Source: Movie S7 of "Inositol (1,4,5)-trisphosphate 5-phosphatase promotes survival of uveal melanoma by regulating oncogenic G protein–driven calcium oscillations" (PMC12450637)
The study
Most uveal melanomas, a cancer of the eye, carry mutations that keep the G protein subunits GNAQ or GNA11 constitutively active, which raises production of IP3, a messenger that releases calcium from internal stores. The authors study INPP5A in this setting and image calcium in single tumour cells.

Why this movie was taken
It extends the calcium imaging from cell lines to a patient's tumour. Cells from a fine-needle biopsy of a primary human uveal melanoma were grown overnight on fibronectin-coated glass and loaded with Oregon Green 488-BAPTA-1 AM, a dye that is brighter when cytoplasmic calcium rises. This is the sample without the GNAQ/11 inhibitor FR900359; a companion movie shows treated cells. The legend does not say whether vehicle was added, and the tumour's mutation is not given. Single grey-scale panel, widefield fluorescence, 10X objective, room temperature; the methods give 10 s between images. No clock or scale bar.

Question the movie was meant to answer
How does cytoplasmic calcium behave over time in individual primary tumour cells when no stimulus is added?

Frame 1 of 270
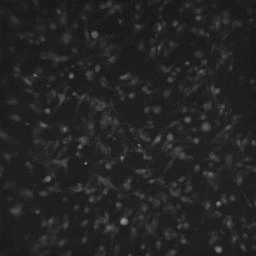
These are cells from a patient's uveal melanoma, one day out of the eye, and the question is whether their calcium signalling runs without any stimulus. In most such tumours, mutant GNAQ or GNA11 stays active and drives phospholipase C-beta to split PIP2 into diacylglycerol and IP3. IP3 opens receptors on the endoplasmic reticulum, calcium enters the cytoplasm, and SERCA and plasma-membrane pumps clear it. INPP5A limits the signal by dephosphorylating IP3. Because calcium first promotes and then inhibits IP3 receptor opening, steady IP3 can produce repeated spikes rather than a constant rise. This tumour's mutation is not given, so constitutive drive here is likely but unproven.

The cells have attached to fibronectin to differing degrees: some are spread into spindle or branched shapes with thin processes, while others remain rounded. A biopsy can also carry macrophages or stromal cells, which shape alone cannot identify. Most cells are dim, consistent with low resting calcium, and a few compact, round ones are brighter. That brightness may mean raised calcium, but Oregon Green BAPTA-1 is read at one wavelength, so thicker cells, heavier dye loading or damaged membranes could look the same. This frame is therefore a baseline; only changes within each cell can reveal spontaneous release.

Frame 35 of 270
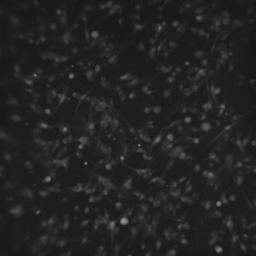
Calcium is already rising in a few scattered cells without an added stimulus, while nearly the whole population stays at its starting level; only about 1% of cells are raised at once. A small cell near the centre and a blurred one toward the lower left each brighten and then dim again within about 11 frames. Every third image is shown twice, so at 10 s per image that is little over a minute, and frame 35 falls just under four minutes in. Their still neighbours argue against a lamp or focus artefact. A third cell, left of centre, rises from about frame 14, peaks near frame 20 and has lost nearly half its rise by frame 35, so it is a longer but reversible calcium signal rather than lasting rounding.

These rises fit store release through IP3 receptors followed by pump clearance, although calcium entry could look similar. They occur in separate cells at different times, so each cell probably reaches its own release threshold rather than following a shared wave.

The bright round cells hold steady, so their brightness does not reflect spiking. A cell near the bottom creeps toward its bright round neighbour and trails a process, showing it is alive and motile; its brightness is therefore hard to read as calcium.

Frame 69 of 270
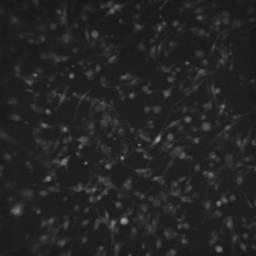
Individual cells keep releasing calcium at their own times, more of them are active (about 7% raised at frame 69), and the responses now differ clearly in length. A spindle cell just right of centre jumps to its peak near frame 48 within one 10 s image, stays high for over a minute, and keeps about half its rise at frame 69. Its outline barely changes, so this is better read as calcium than as rounding. The fast rise suggests self-amplifying release, in which calcium helps open more IP3 receptors. A fall spread over more than two minutes suggests that continued release or store-operated entry partly offsets the pumps.

Another elongated cell, toward the upper right, rises more gradually, peaks around frame 48 and has largely recovered by frame 69, and a small cell near the bottom has dimmed again by frame 58. The small cell near the centre that fired around frame 20 fires again around frame 53, so its stores can recover within about four minutes. By frame 69 a rounded cell above centre and cells toward the lower left have brightened, while most neighbours stay steady. This scatter argues against a shared wave. Spread cells are clearly active, but their tumour identity and GNAQ/11 dependence remain unproven here.

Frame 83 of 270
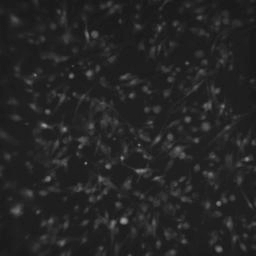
Calcium is being released and cleared in different cells at once, so activity continues although each rise ends. The spindle cell right of centre is back at its own starting level by about frame 78, a little over three minutes after its rise began at 10 s per distinct image. The rounded cell above centre has also dimmed, which supports reversible calcium signals over dye leakage or cell death.

A small compact cell near the centre fires around frames 72-77 and is mostly recovered by frame 83, while a cell at left brightens over the same period and stays raised. A branched cell below centre then brightens, about a minute after the compact cell, along with a spindle cell at upper left whose round neighbour does not change. That spindle also gave a very brief rise near frame 42, so it now repeats after about four and a half minutes. The branched cell's process points toward the compact cell that fired earlier, so a passed signal is possible, but with so many cells firing independently, coincidence is as likely. Varied durations probably reflect differences in IP3 production, INPP5A activity, store filling or calcium entry, none measured here.

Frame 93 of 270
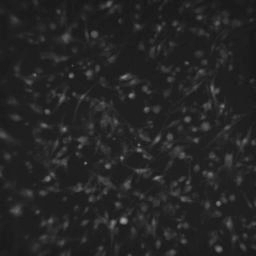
Individual cells are completing one calcium rise while others begin theirs, so the active population keeps turning over; about a tenth of the cells are raised at once, ten minutes into the recording. The cell at left that had stayed raised drops sharply between frames 85 and 88, and the upper-left spindle cell and the branched cell below centre fade by frame 93. Even a prolonged elevation is therefore reversible, which fits pumps overtaking release once IP3 receptors close.

A rounded cell above centre brightens by frame 88, followed by a nearby elongated cell by frame 90. It is not the rounded cell that fired near frame 69, which lies farther to the right, so this is its first visible rise rather than a repeat. The pair could be coupled, but a blurred cell at upper left and a branched spindle cell at right also brighten, far apart.

Below and right of centre, a long thin process becomes visible between frames 83 and 85. That is probably too fast for growth, so calcium most likely rose in an existing process, though whether by a travelling wave cannot be resolved at this frame rate.

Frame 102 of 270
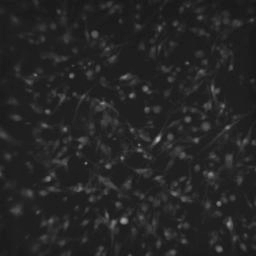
More cells now fire a second time, as expected if IP3 production persists and stores refill between releases. The spindle cell just right of centre brightens sharply between frames 96 and 99 and is still bright at frame 102. By position it is the cell that fired near frame 48, so its rises are roughly five and a half minutes apart at 10 s per distinct image. Two events do not establish a regular rhythm, and store-operated entry, not measured here, probably helps the refilling.

Above and left of centre, a cell body and its long curved process brighten together by frame 99, so calcium rises through both within the sampling gap. A small round cell above centre brightens by frame 95, and a spindle cell near the bottom right by frame 96. Meanwhile the blurred upper-left cell returns toward baseline. The thin process below and right of centre also fades without obviously retracting, which supports calcium over growth as the reason it appeared.

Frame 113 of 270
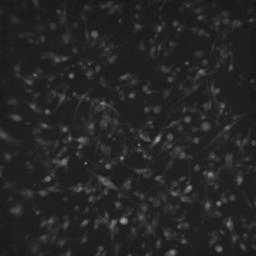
Calcium rises quickly and clears slowly in several cells, an asymmetry expected when calcium-assisted opening of IP3 receptors outpaces the pumps. A large spindle cell below and left of centre brightens between frames 102 and 104, then fades only partly by frame 113, while its outline hardly changes. The spindle cell right of centre is also declining slowly from its second rise, again over minutes. Continued release or calcium entry, or slow IP3 breakdown, could prolong it. By contrast, a cell near the bottom brightens by frame 104 and is largely recovered by frame 109, under a minute at 10 s per distinct image.

The curved cell beside the right-hand spindle brightens around frame 110, well over a minute after its neighbour. Direct calcium waves between cells usually take seconds, so independent firing is more likely, though slow paracrine signalling is possible. A compact cell farther toward the lower right brightens by frame 113, as the small round cell above centre dims. About one cell in six is now raised, far more than at the start.

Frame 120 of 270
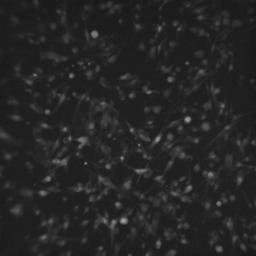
Several cells start a new calcium rise as others finish clearing one, and the branched cell below centre fires again. It brightens along its body and short processes between frames 119 and 120, just over four minutes after its first rise at 10 s per distinct image, with no obvious change in outline. The compact cell its long process points toward shows only a weak rise just beforehand, well under a fifth of its earlier peak, which weakens the earlier idea of a passed signal. Repeated release from within the cell is more likely, probably after IP3 receptors recover and stores refill.

The bright round cell beside the upper-left spindle, steady until now, also brightens from about frame 116 without changing shape. High resting brightness therefore does not mark a cell that cannot signal, and the spindle next to it stays quiet.

In the same sampling gap as the branched cell, a rounded cell right of centre and a small cell near the centre, with its thin process, also brighten. Most cells between them do not, so coincidence is more likely than a wave.

The large spindle cell below and left of centre is nearly back to baseline by frame 117, and the long curved process has faded. The right-hand spindle still keeps about half its rise.

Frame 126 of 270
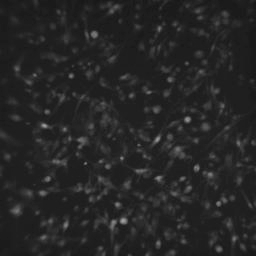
Calcium release starts abruptly in several separated cells while others finish clearing it, and nearly a quarter of the cells are raised at once by frame 126, so the unstimulated activity has grown over these 14 minutes rather than run down. Cooling to room temperature, handling or illumination might contribute to that growth, and the movie cannot separate them. An elongated cell at left and a spindle cell toward the lower left both brighten between frames 122 and 123; the first is still bright at frame 126, while the second has begun to fade. Most cells between them barely change, so chance overlap is more likely than a wave. A cell at the upper left edge follows by frame 125, and a small compact cell toward the lower right rises sharply between frames 125 and 126.

Clearance differs just as much. The small cell near the centre and its thin process are nearly back to baseline, under a minute after they brightened at 10 s per distinct image, whereas the branched cell below centre has faded only slightly. The right-hand spindle also remains raised. Cells that started together therefore recover at different rates, probably because IP3 breakdown, calcium entry or pumping differs between them.

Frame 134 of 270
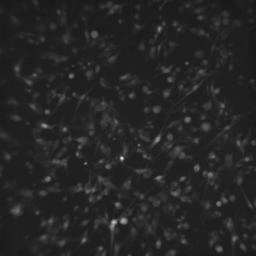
The compact cell near the centre releases calcium again, brightening sharply between frames 133 and 134, nearly seven minutes after it first fired at 10 s per distinct image. Self-amplifying opening of IP3 receptors could produce such an abrupt rise. The branched cell that points toward it fired first this time, by about a minute and a half, and has now largely faded. That reversed order and long delay further weaken a fixed relay between them, although slow paracrine influence remains possible.

Near the bottom, the cell that crept toward a bright round neighbour rises strongly by frame 131 along both its body and its trailing process, one of the largest responses so far. The round cell right beside it stays steady, so the signal does not pass between them.

A long spindle cell toward the upper right also brightens along its body and thin processes by frame 134, while a branched cell above it and a small cell near the bottom left rise too. Meanwhile, the rounded cell right of centre dims and the lower-left spindle clears. The elongated cell at left and the right-hand spindle remain raised, so continued release or calcium entry probably still offsets pumping in them.

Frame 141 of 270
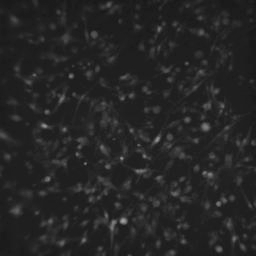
The branched cell below centre starts a further calcium rise by frame 141, only a little over two minutes after its last at 10 s per distinct image, against just over four before. Its unequal intervals fit chance triggering of IP3 receptor clusters after a recovery period better than a fixed clock. The compact cell its process points toward stays bright to about frame 137 and has largely cleared by frame 141. Both of its rises have now been followed within about a minute by the branched cell, so slow paracrine influence is possible, but a cell that fires this often will also follow its neighbours by chance.

Elsewhere, an oval cell left of centre brightens by frame 137, a spindle cell at left by frame 139 and a large rounded cell at right by frame 140. The blurred cell at upper left also fires around frame 137 while the spindle near it stays quiet. The cell near the bottom with a long process fades, while the right-hand spindle stays raised. Activity therefore remains asynchronous, in both spread and rounded cells.

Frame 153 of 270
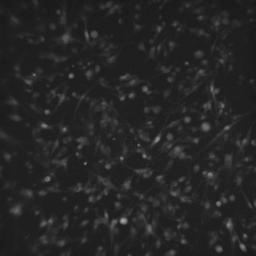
Calcium clears from one group of cells while another group fires, so release continues without a stimulus about 17 minutes into the recording at 10 s per distinct image. The oval cell left of centre returns close to its neighbours' level by frame 147, just over a minute after it was first seen raised, while the branched cell below centre fades more gradually.

A long spindle cell at right brightens along its body and processes by frame 149, another above it by frame 151, and a cell near the bottom by frame 153. The upper-left spindle beside the round cell also brightens by frame 153. This is its fourth rise, at gaps of about four and a half, four and three and a half minutes, so some cells come close to a regular rhythm, as expected when a recovery period sets most of the interval. The blurred cell near it rises at almost the same time, but fired without it around frame 137, so local coupling is unproven.

The right-hand spindle is still raised after about six minutes, against little over three for its first rise, though only about a third of the second remains. The same cell can therefore clear calcium at different speeds; calcium entry, slower IP3 breakdown or unresolved repeat releases could prolong it.

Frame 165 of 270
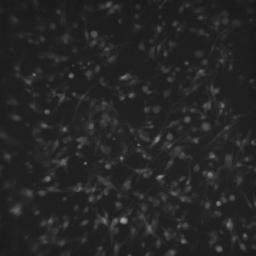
Pumps are now clearing calcium from several cells faster than it is released, while new cells begin to fire, so the population stays active without synchronising. The large rounded cell at right, raised since about frame 140, fades to near its starting level but keeps its round outline. That supports a reversible calcium rise lasting under three minutes at 10 s per distinct image, rather than dye leaking from a dying cell. The long spindle at right also dims, and so do the upper-left spindle and its blurred neighbour. That pair has now fallen as well as risen within a similar period, which keeps local coupling possible.

A branched cell at left brightens by frame 157 and a small rounded cell at lower right by frame 161. A thin, curved process right of centre becomes visible by frame 159, again too abruptly for likely growth. Below and right of centre, a compact cell brightens sharply between frames 163 and 165, as expected from self-amplifying store release. The right-hand spindle keeps only about a quarter of its rise after seven and a half minutes, so its pumps are slowly gaining on release or entry.

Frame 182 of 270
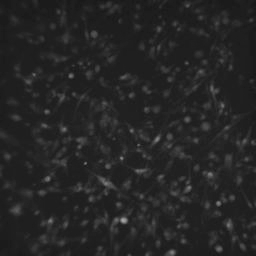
Several cells seen firing earlier now release calcium again, so their stores can evidently refill and IP3 production probably persists after about 20 minutes without a stimulus, at 10 s per distinct image. The large spindle cell below and left of centre brightens along its body and tapered ends between frames 179 and 182, nearly nine minutes after its first rise. The small cell near the centre with a thin process also fires again by frame 182, one of a long series of rises two to four minutes apart. The branched cell below centre rises by frame 179 without a clear preceding rise in the compact cell it points toward, which favours triggering from within.

Clearance is equally active. The compact cell below and right of centre largely recovers by frame 171, within about a minute of firing, and a branched cell near the bottom fades by frame 173. A round cell right of centre fires for a second time around frame 170, more than five minutes after its first, then dims without changing shape. The right-hand spindle has lost nearly all of its second rise about nine minutes after it began, so pumping has gradually overtaken release or entry.

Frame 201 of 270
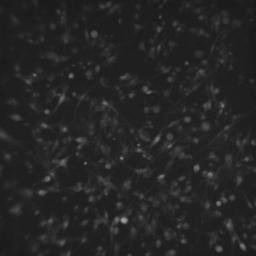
Calcium is cleared from the cells that had just fired while others release it, many of them repeating. The large spindle cell below and left of centre fades from about frame 188 and is nearly at baseline by frame 195, about a minute and a half after its peak at 10 s per distinct image, so pumping has overtaken release. The branched cell below centre declines more gradually.

The right-hand spindle returns to its starting level by about frame 198, roughly ten minutes after its second rise began; even this long elevation was reversible. A spindle cell just beyond it, below and to the right, brightens along its body and long thin process by frame 195 without any matching change in the first spindle. That favours separate triggering. Above and left of centre, the cell with the long curved process brightens again along body and process by frame 201, about 11 minutes after its earlier rise, so long quiet periods do not mean a silenced cell.

The upper-left spindle and its blurred neighbour both appear brighter at frame 191 and dimmer by frame 195. They have now risen close together three times, but each has also fired without the other, so chance remains a reasonable explanation and coupling through gap junctions or a secreted signal is unproven.

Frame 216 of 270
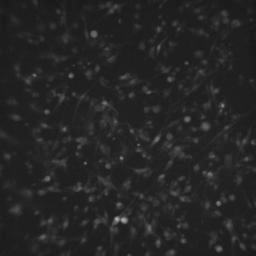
Calcium release remains abrupt and local about 24 minutes into the recording at 10 s per distinct image. The compact cell near the centre brightens sharply by frame 209 and is largely recovered by frame 216. By position this is its third clear rise, at gaps of nearly seven and then just over eight minutes, which fits persistent IP3 production with store refilling. The branched cell below centre, whose thin process reaches its way, brightens by frame 206, just before the compact cell rather than after it as in two earlier rises. An inconsistent order argues against a fixed relay, though slow influence remains possible.

Near the bottom, a rounded cell and its tail brighten together by frame 213, while the bright round cell touching it stays steady. Contact alone therefore does not spread this signal. A cell toward the lower left rises by frame 206 and fades within about a minute.

Two rounded cells at right also brighten, and so does the bright round cell beside the upper-left spindle, for a second time, while that spindle stays quiet. A left-edge spindle and a lower-right spindle clear. The right-hand spindle now stays at its starting level without firing again.

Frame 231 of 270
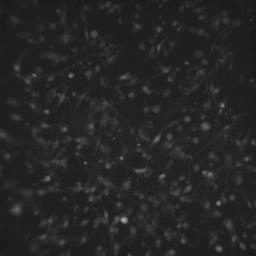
Calcium is cleared abruptly in some cells while others release it, about 26 minutes into the recording at 10 s per distinct image. The rounded cell with a tail near the bottom stays bright to frame 221, then drops by frame 223. Its touching bright neighbour never follows, which again shows that contact alone does not spread the signal. Such a sharp fall fits IP3 receptors closing, so that pumping is no longer opposed.

A spindle cell just left of that pair brightens by frame 223, the left-edge spindle by frame 226, about three minutes after its last rise, and a compact cell below and right of centre by frame 229. By frame 231 an oval cell left of centre rises too. The upper-left spindle brightens around frame 223 and fades, while its round neighbour clears the rise it began on its own near frame 212. The two sit side by side yet fire at different times.

Of the two rounded cells at right, one dims sooner and the other stays raised longer, while the right-hand spindle stays quiet at its starting level. Recovery therefore remains specific to each cell.

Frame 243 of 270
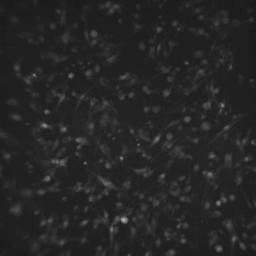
Calcium release recurs in cells that have already cleared it, about 27 minutes into the recording at 10 s per distinct image. The large spindle cell below and left of centre brightens sharply between frames 235 and 237 along its body and tapered ends, then fades slowly. This is its third clear rise, at gaps of nearly nine and then six minutes. Its recurrence fits continuing IP3 production with store refilling, while the unequal gaps suggest chance triggering after recovery.

An elongated cell at left fires between frames 237 and 239 and stays bright, and the blurred upper-left cell fires near frame 239 without the spindle beside it. The long spindle at right and the cell near the bottom with a long process also brighten by frame 243, each along body and process. Meanwhile pumps bring calcium down in the branched cell below centre, the left-edge spindle and the compact cell below and right of centre. The large rounded cell at right dims gradually, and the right-hand spindle remains quiet. About one cell in eight is raised at once, yet neither firing nor recovery has become synchronised.

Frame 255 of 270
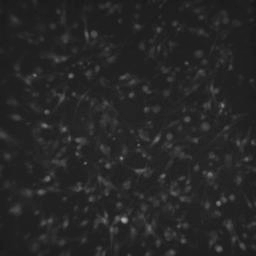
Calcium clearance is completing in one set of cells as release starts in another, still unsynchronised about 28 minutes into the recording at 10 s per distinct image. The large spindle cell below and left of centre fades steadily and is close to baseline by frame 255, about two minutes after firing. Its earlier rises cleared at a similar pace, so its balance of release and pumping seems fairly consistent. The right-hand spindle, whose two rises lasted about three and ten minutes, shows that this balance can also shift within a cell.

Just above the fading spindle, an oval cell brightens between frames 247 and 249. The branched cell below centre brightens again by frame 251, as does the left-edge spindle, each between two and three minutes after its last rise. Persistent IP3 with store refilling would explain such repeats. The upper-left spindle brightens by frame 255, while its blurred and round neighbours are still dim; a different elongated cell farther down that side brightens with it. The long spindle at right and a rounded cell right of centre have dimmed.

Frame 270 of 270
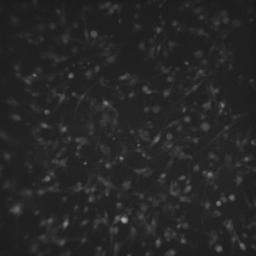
Calcium release continues in individual cells to the end of the recording, 30 minutes without an added stimulus at 10 s per distinct image. The compact cell near the centre fires sharply by frame 263 and is nearly recovered by frame 270. This is its fourth clear rise, at gaps of roughly seven, eight and six minutes, so persistent IP3 with store refilling still fits. The branched cell pointing toward it had faded by about frame 260 and does not follow before the movie ends, which weakens a fixed relay but leaves slow influence open.

The cell with the long curved process brightens again by frame 270, and a spindle toward the lower left by frame 267. The blurred upper-left cell fires near frame 257, just after the spindle beside it, and both clear, as does the left-edge spindle. The right-hand spindle ends slightly below its starting level.

Spontaneous, asynchronous and often repeated calcium rises are therefore established here. About two-thirds of the cells that can be followed have risen clearly at least once and roughly half more than once, although most are at rest at any one moment. Their dependence on GNAQ/11 needs the inhibitor comparison.

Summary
In uveal melanoma, active GNAQ or GNA11 typically drives phospholipase C-beta to make IP3, which opens calcium channels on the endoplasmic reticulum. INPP5A breaks IP3 down, while pumps clear the calcium. These biopsy cells raised and cleared calcium without added stimulus throughout the recording. Every third image is shown twice, so the 270 frames hold 181 images, 30 minutes at 10 s each. Activity was sparse at first (about 1% of cells raised at once in the first five minutes), climbed to about 16% between 10 and 15 minutes, then held near 11-13%.

Repeats appeared from about frame 53. The compact central cell fired near frames 75, 134, 208 and 263 (about 8, 15, 23 and 29 minutes). The large spindle below and left of centre fired near frames 104, 182 and 236 (about 11.5, 20 and 26 minutes). A typical rise peaked within about 30 s and took about 80 s to fall to a fifth of its peak. Repeats with little shape change fit self-amplifying release followed by store refilling, although calcium entry was not excluded. No wave crossed the population.

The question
Calcium in individual cells is not steady. Of 236 cell positions followed, about two-thirds showed at least one clear rise (over 30% above baseline) and a third showed three or more, each with its own timing; most cells are at rest at any one moment. The oval cell left of centre and the large rounded cell at right stand out at frame 141 and are dimmer at 201.

The movie answers only partly for tumour cells specifically, because identity and mutation are unknown, and calcium concentrations cannot be read from this dye. The cause needs the companion movie of inhibitor-treated cells. There, the same criterion finds rises in only about 9% of 171 positions, which supports GNAQ/11 dependence, though each condition is a single field.

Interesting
1. The right-hand spindle cleared its first rise in little over three minutes but took about ten to clear its second, so clearance can change within one cell. Slower IP3 breakdown or added calcium entry could explain this; in HEK293 cells lacking STIM1/2, spikes also change from thin to broad, which a model attributes to calcium feedback on IP3 production and degradation (PMC12341962). Confidence is moderate, from two events. An IP3 sensor, or blocking entry during a broad rise, would test it.

2. Some cells fire almost regularly: the upper-left spindle about every four minutes, and a small cell near the centre every two to four. Others are less even, such as the branched cell below centre (two to four minutes). Random triggering after a recovery period, as described for IP3-evoked spikes in HEK293 cells (PMC12373179), could give both. Confidence is moderate, given few events per cell. Longer, faster recordings with INPP5A levels altered would test it.

3. Activity rose over the first 10-15 minutes and neighbours showed little coupling. The upper-left spindle and a blurred neighbour rose close together four times, only marginally more than chance, and the round cell beside them fired at other times. The early climb may reflect cooling, handling or light rather than the tumour, since untreated MP46 cells in a companion movie also started slowly. Confidence is low; varying illumination and temperature, and blocking gap junctions or purinergic receptors, would test both points.

